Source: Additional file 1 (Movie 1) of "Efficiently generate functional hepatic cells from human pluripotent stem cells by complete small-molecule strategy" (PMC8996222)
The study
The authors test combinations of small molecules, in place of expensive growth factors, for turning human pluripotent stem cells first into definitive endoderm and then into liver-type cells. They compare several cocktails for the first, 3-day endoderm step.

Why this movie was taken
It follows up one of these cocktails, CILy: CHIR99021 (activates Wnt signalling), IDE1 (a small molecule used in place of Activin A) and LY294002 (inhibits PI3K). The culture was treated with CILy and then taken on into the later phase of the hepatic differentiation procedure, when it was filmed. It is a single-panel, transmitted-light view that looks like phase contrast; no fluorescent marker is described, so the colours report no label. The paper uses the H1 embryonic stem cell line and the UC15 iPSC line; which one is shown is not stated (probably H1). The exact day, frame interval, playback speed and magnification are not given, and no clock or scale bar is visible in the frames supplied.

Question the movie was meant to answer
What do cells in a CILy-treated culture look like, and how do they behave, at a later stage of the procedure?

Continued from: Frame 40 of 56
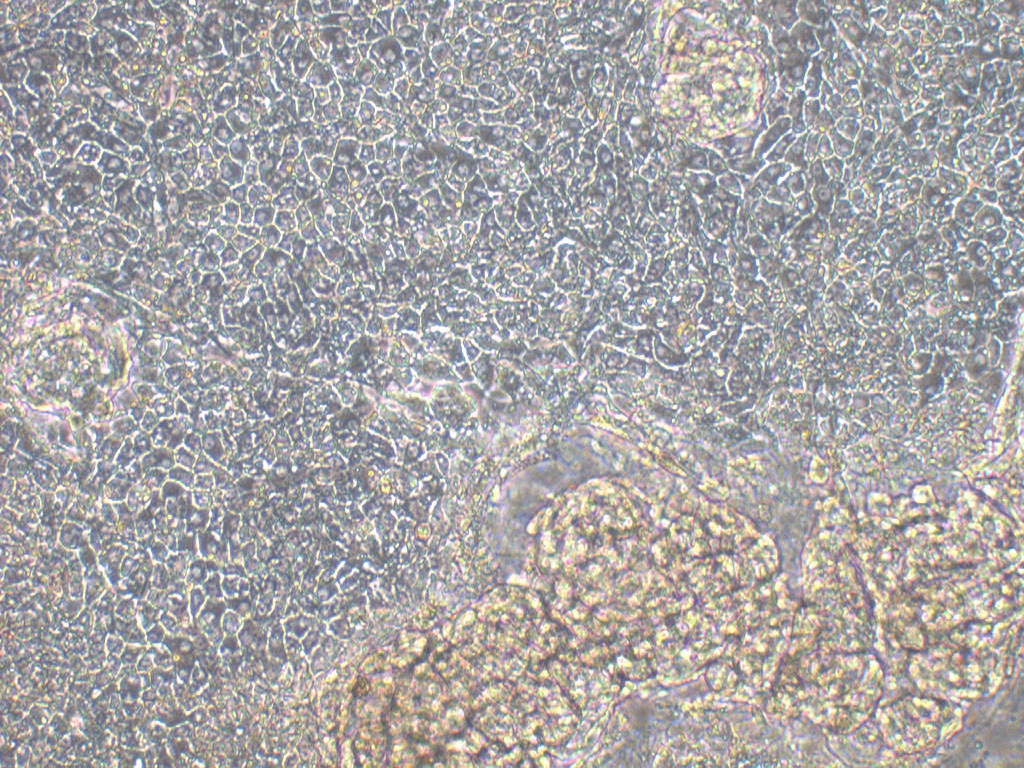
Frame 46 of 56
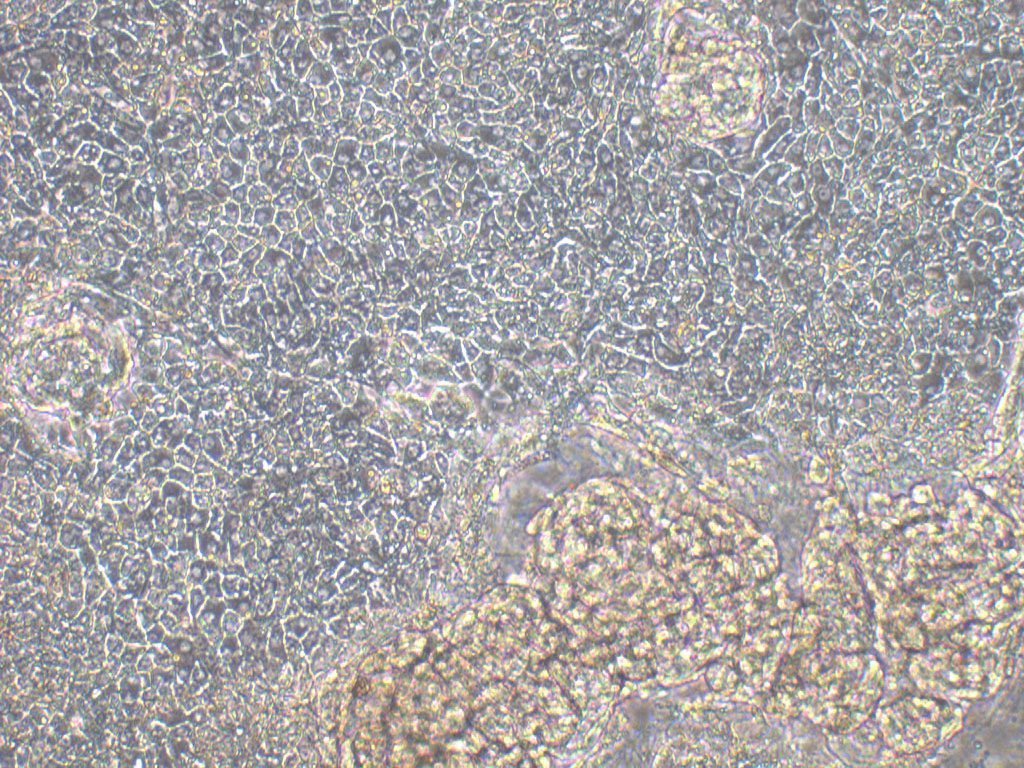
The upper cluster contracts and relaxes, and the patch beside the pocket then shortens. At frame 43 the cluster's cells are drawn in from both sides; by frame 46 they have spread back, while the patch's cells are pulled toward their own centre with the fold and near pocket wall. This replays the moments of frames 13 and 16, so it confirms neither a second beat nor a pause between beats.

The sequence keeps the same meaning: the two sites occupy opposite states in these two images. Separate pacemaker-like cells would explain that most simply, with slow conduction from one site to the other as an alternative that the sampling cannot exclude.

The left cluster keeps its ring, so the upper cluster's strong contraction does not require the left one to fire. The large mass keeps its lobes and its edge against the pocket. The polygonal cells beside the upper cluster are tugged by only a few percent of their width and recover with it, so they are attached to it but resist its pull.

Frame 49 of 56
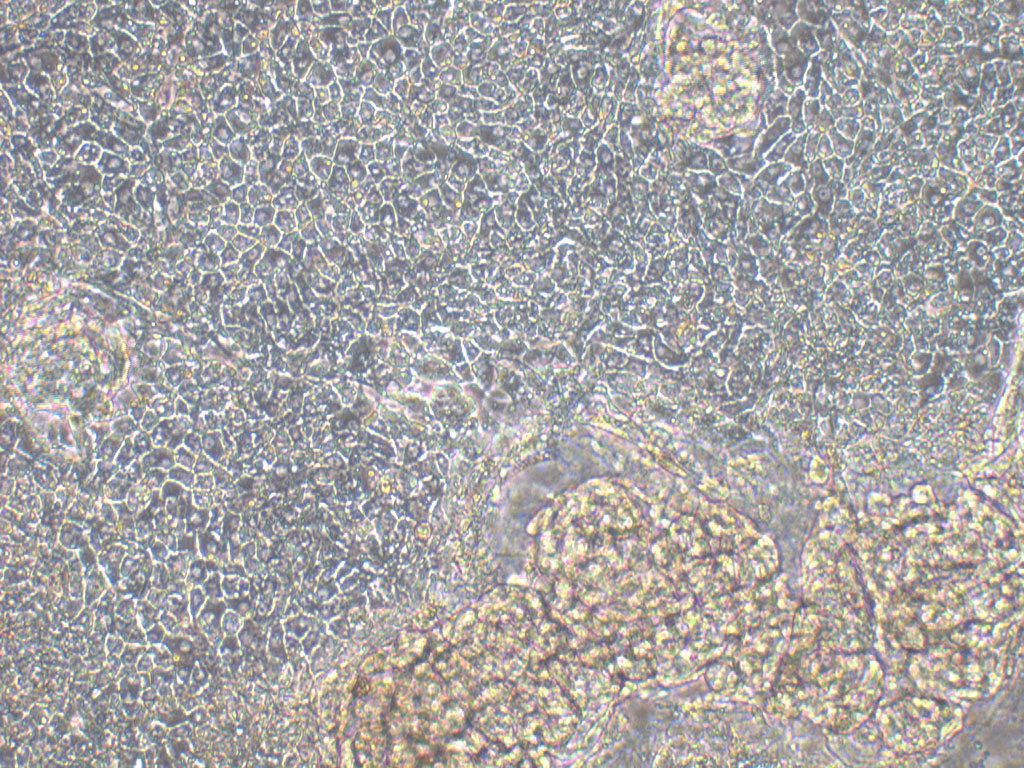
Both small clusters are contracted and the patch beside the pocket has relaxed. The upper cluster's cells are drawn together and the left cluster's ring and round-cell centre look smeared, because both were moving while the image was captured. The polygonal sheet between them stays sharp with its neighbours unchanged, so a whole-field focus change is unlikely.

This is the moment of frame 19 shown again. Its exact match in shape is therefore expected, and it cannot be used as evidence for a repeatable beat, a long pause or slow pacing.

The motion still fits cardiomyocyte-like cells shortening on a calcium rise. It remains the only captured moment when the left cluster contracts, and the upper cluster happens to be contracting too. Shared excitation through connecting cells is possible, but one coincidence cannot separate it from two independent beaters. The large mass keeps its lobes and its edge against the pocket, so it is not in step with them here.

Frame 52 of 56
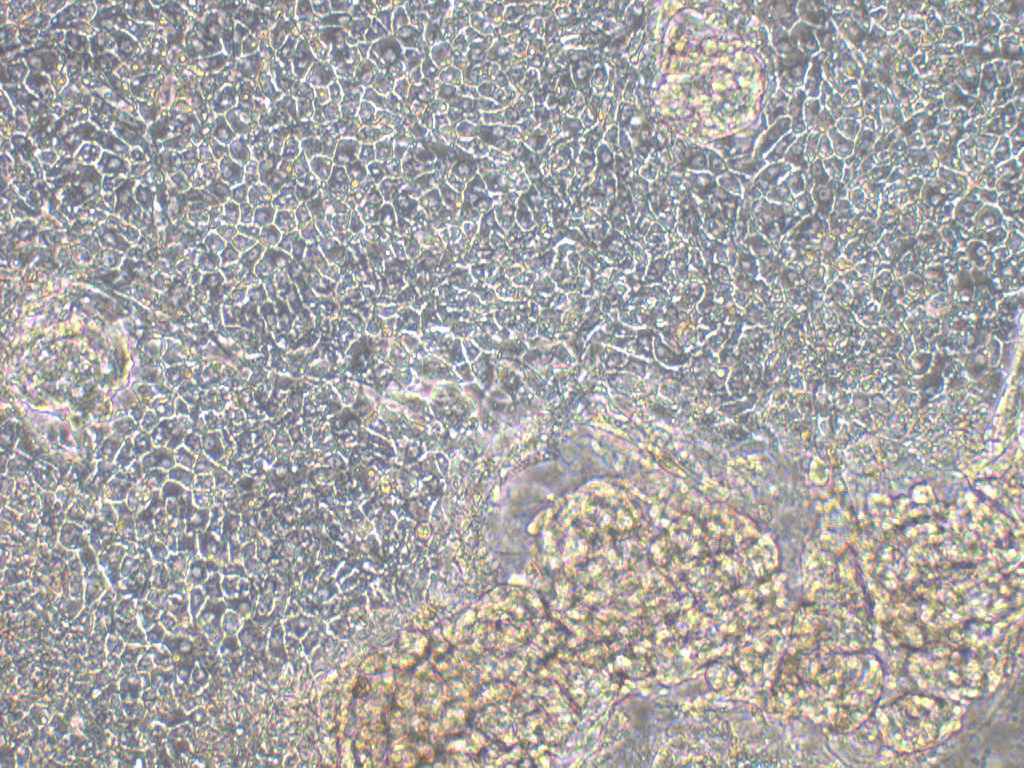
The large mass shortens as both small clusters return to rest. Its lobes draw inward, the rounded lobe's edge pulls back from the pocket, and the lobes on either side converge on their own centres. The clusters' cells have spread out again, with the upper rim and the left ring crisp. The neighbouring polygonal cells hold their places.

This is the moment of frame 22 repeated, so it is not a second cycle. It does restate the main point about the mass: contraction there is real and widespread, and it occurs when the clusters are relaxed. The mass is therefore out of step with them, which fits separate pacing or a delay in conduction. No conducting path is visible.

Cardiomyocyte-like cells remain the best explanation for quick, reversible shortening of so much tissue. Smooth-muscle-like cells are less likely if the movement is as fast as the smearing within a single image suggests, but are not excluded.

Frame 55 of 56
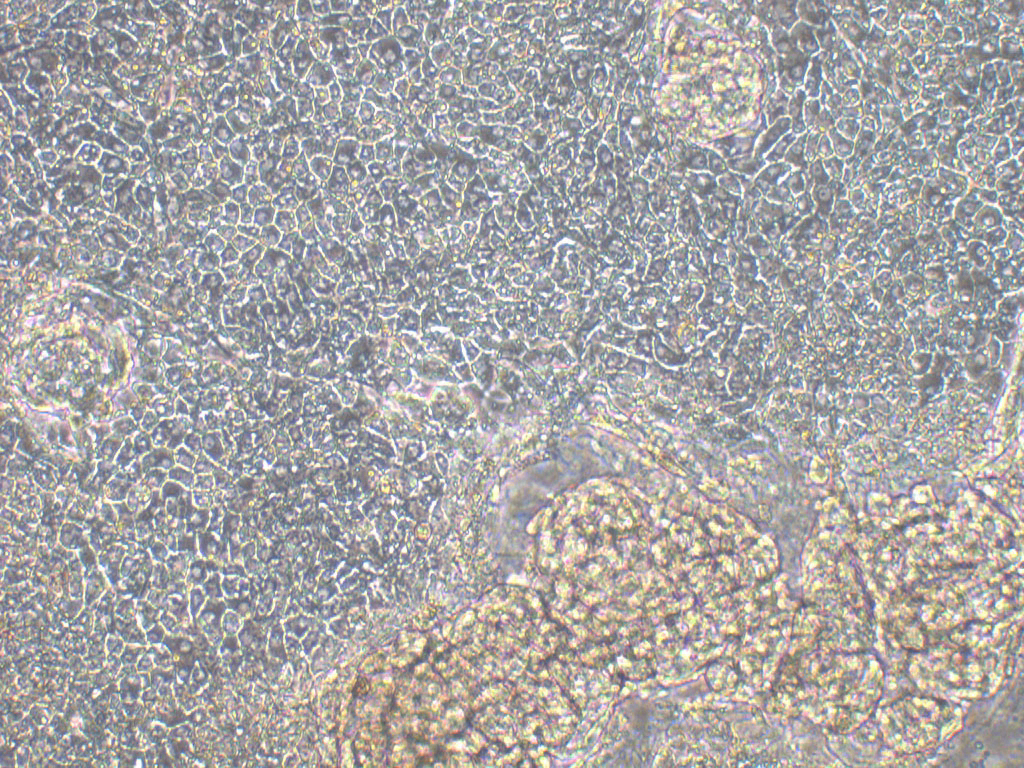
The large mass recoils to its resting shape while the patch beside the pocket contracts. The rounded lobe's edge moves back toward the pocket and the lobes regain their relaxed arrangement, so this change in the mass is relaxation. The patch's cells are drawn toward their centre, carrying the fold and near pocket wall. The upper cluster is slightly drawn in, and the left cluster rests. These are the moments of frame 25 replayed.

The mass, the patch and the small clusters take turns with only partial overlap. Separate pacemaker-like cells would explain that best, and delayed conduction is still possible.

The best-supported reading is a mixed culture: a hepatocyte-like sheet that generates no visible contraction, containing at least four sites of quick, reversible shortening, probably cardiomyocyte-like and including the large mass. That suggests some cells in this CILy-treated culture became mesoderm, but only lineage markers or calcium imaging could confirm it.

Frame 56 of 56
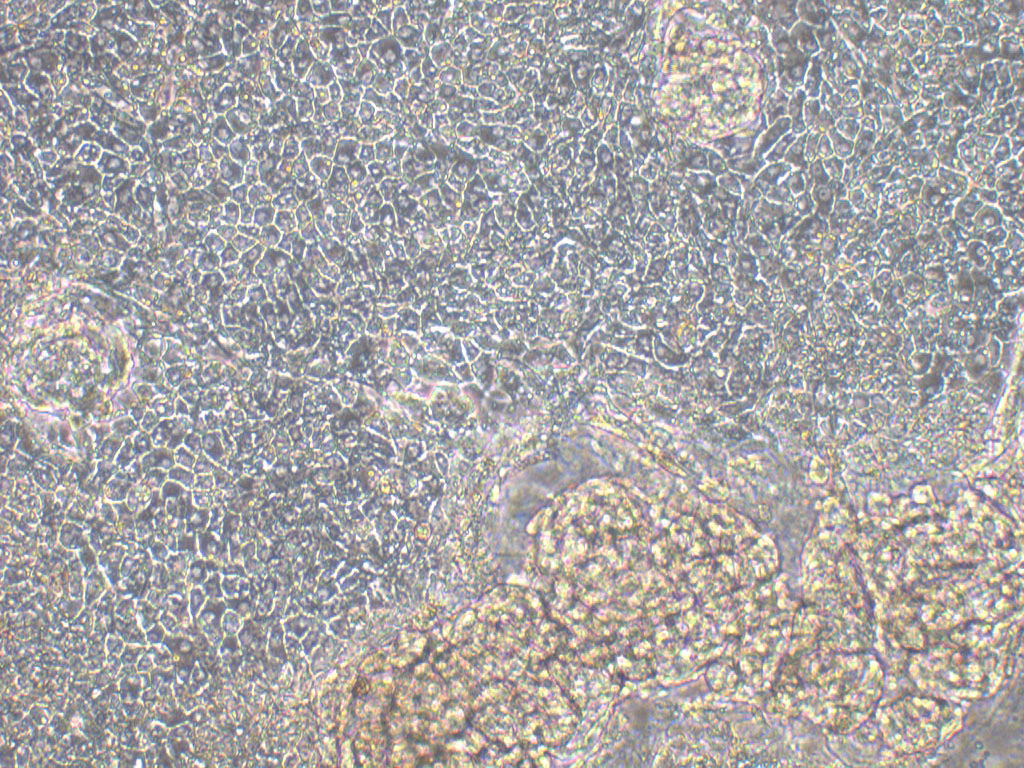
The culture shows no new behaviour in this last step, because the final two frames hold the same captured moment. The patch beside the pocket is still in its shortened state, the upper cluster is still slightly drawn in, and the left cluster and the large mass are relaxed. This says nothing about whether the tissue has stopped contracting, or how long the patch holds its tension.

The mixed-culture reading is unchanged. The polygonal epithelium keeps its borders and neighbours while four separate sites shorten and recover around it: the patch, the two small clusters and the large mass. The contractions of the mass and the upper cluster are as well supported as any, since each moves toward its own centre and returns. Cardiac identity and a regular rhythm remain unproven.

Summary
This culture behaves as a mixed tissue: a hepatocyte-like epithelium that keeps its neighbours and borders, surrounding at least four sites that shorten and recover. A small patch beside the pocket contracts at frames 4, 16 and 25, drawing in the fold and near pocket wall. The upper cluster contracts strongly at frames 13 and 19 and slightly at frame 25, its cells moving by up to about a fifth of an epithelial cell's width. The left cluster contracts at frame 19. The large lobed mass contracts as a whole at frame 22 and has recoiled by frame 25. All sites rest at frames 1, 10 and 28. The force probably comes from cardiomyocyte-like cells shortening on calcium rises, with elastic tissue restoring shape. The file holds only ten distinct moments, each shown for about three frames, and from frame 31 it replays from the start. The later events are therefore not new beats, and no rate or rhythm can be given.

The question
The movie answers this in part. It shows clearly that this CILy-treated culture is not uniform: flat, hepatocyte-like epithelium coexists with thick, three-dimensional tissue (frame 1). It also shows reversible inward contraction in the patch, both small clusters and most of the large mass, best seen at frames 4, 13, 19 and 22. The simplest reading is that some CHIR99021-induced progenitors became mesoderm, probably cardiac, perhaps because IDE1 gave too little Activin-type signalling. IDE1 need not be the only cause: in human pluripotent cultures, cell density together with CHIR99021 dose alone shifts cells between endoderm and precardiac mesoderm (PMC5155150). The movie cannot establish hepatic or cardiac identity, a regular rhythm, how common such tissue is, or that CILy caused it, because it shows one field without markers or a comparison cocktail.

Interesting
The sites contract in different combinations: the upper cluster alone at frame 13, both small clusters at frame 19, the mass alone at frame 22. Separate pacemaker-like cells would explain this, though delayed conduction is possible. Confidence is high for the different timing, low for its cause. Fast calcium imaging across the field, with gap-junction block or a cut between sites, would test it.

The epithelium next to the upper cluster is tugged by only a few percent of a cell's width, and the pull fades within two or three cells. The sheet may be loosely coupled to the cluster, or wrapping stromal cells and adhesion to the dish may absorb the strain. Confidence is high for the short reach, low for the cause. Traction-force microscopy with cadherin, vimentin and collagen staining would help.

The large mass shortens toward several centres at once. It may hold separate muscle-like bundles that share excitation, among other cell types. Confidence is high that it contracts, low for its make-up. Staining sections for cardiac troponin T, smooth-muscle actin, OCT4 and HNF4A would show it.

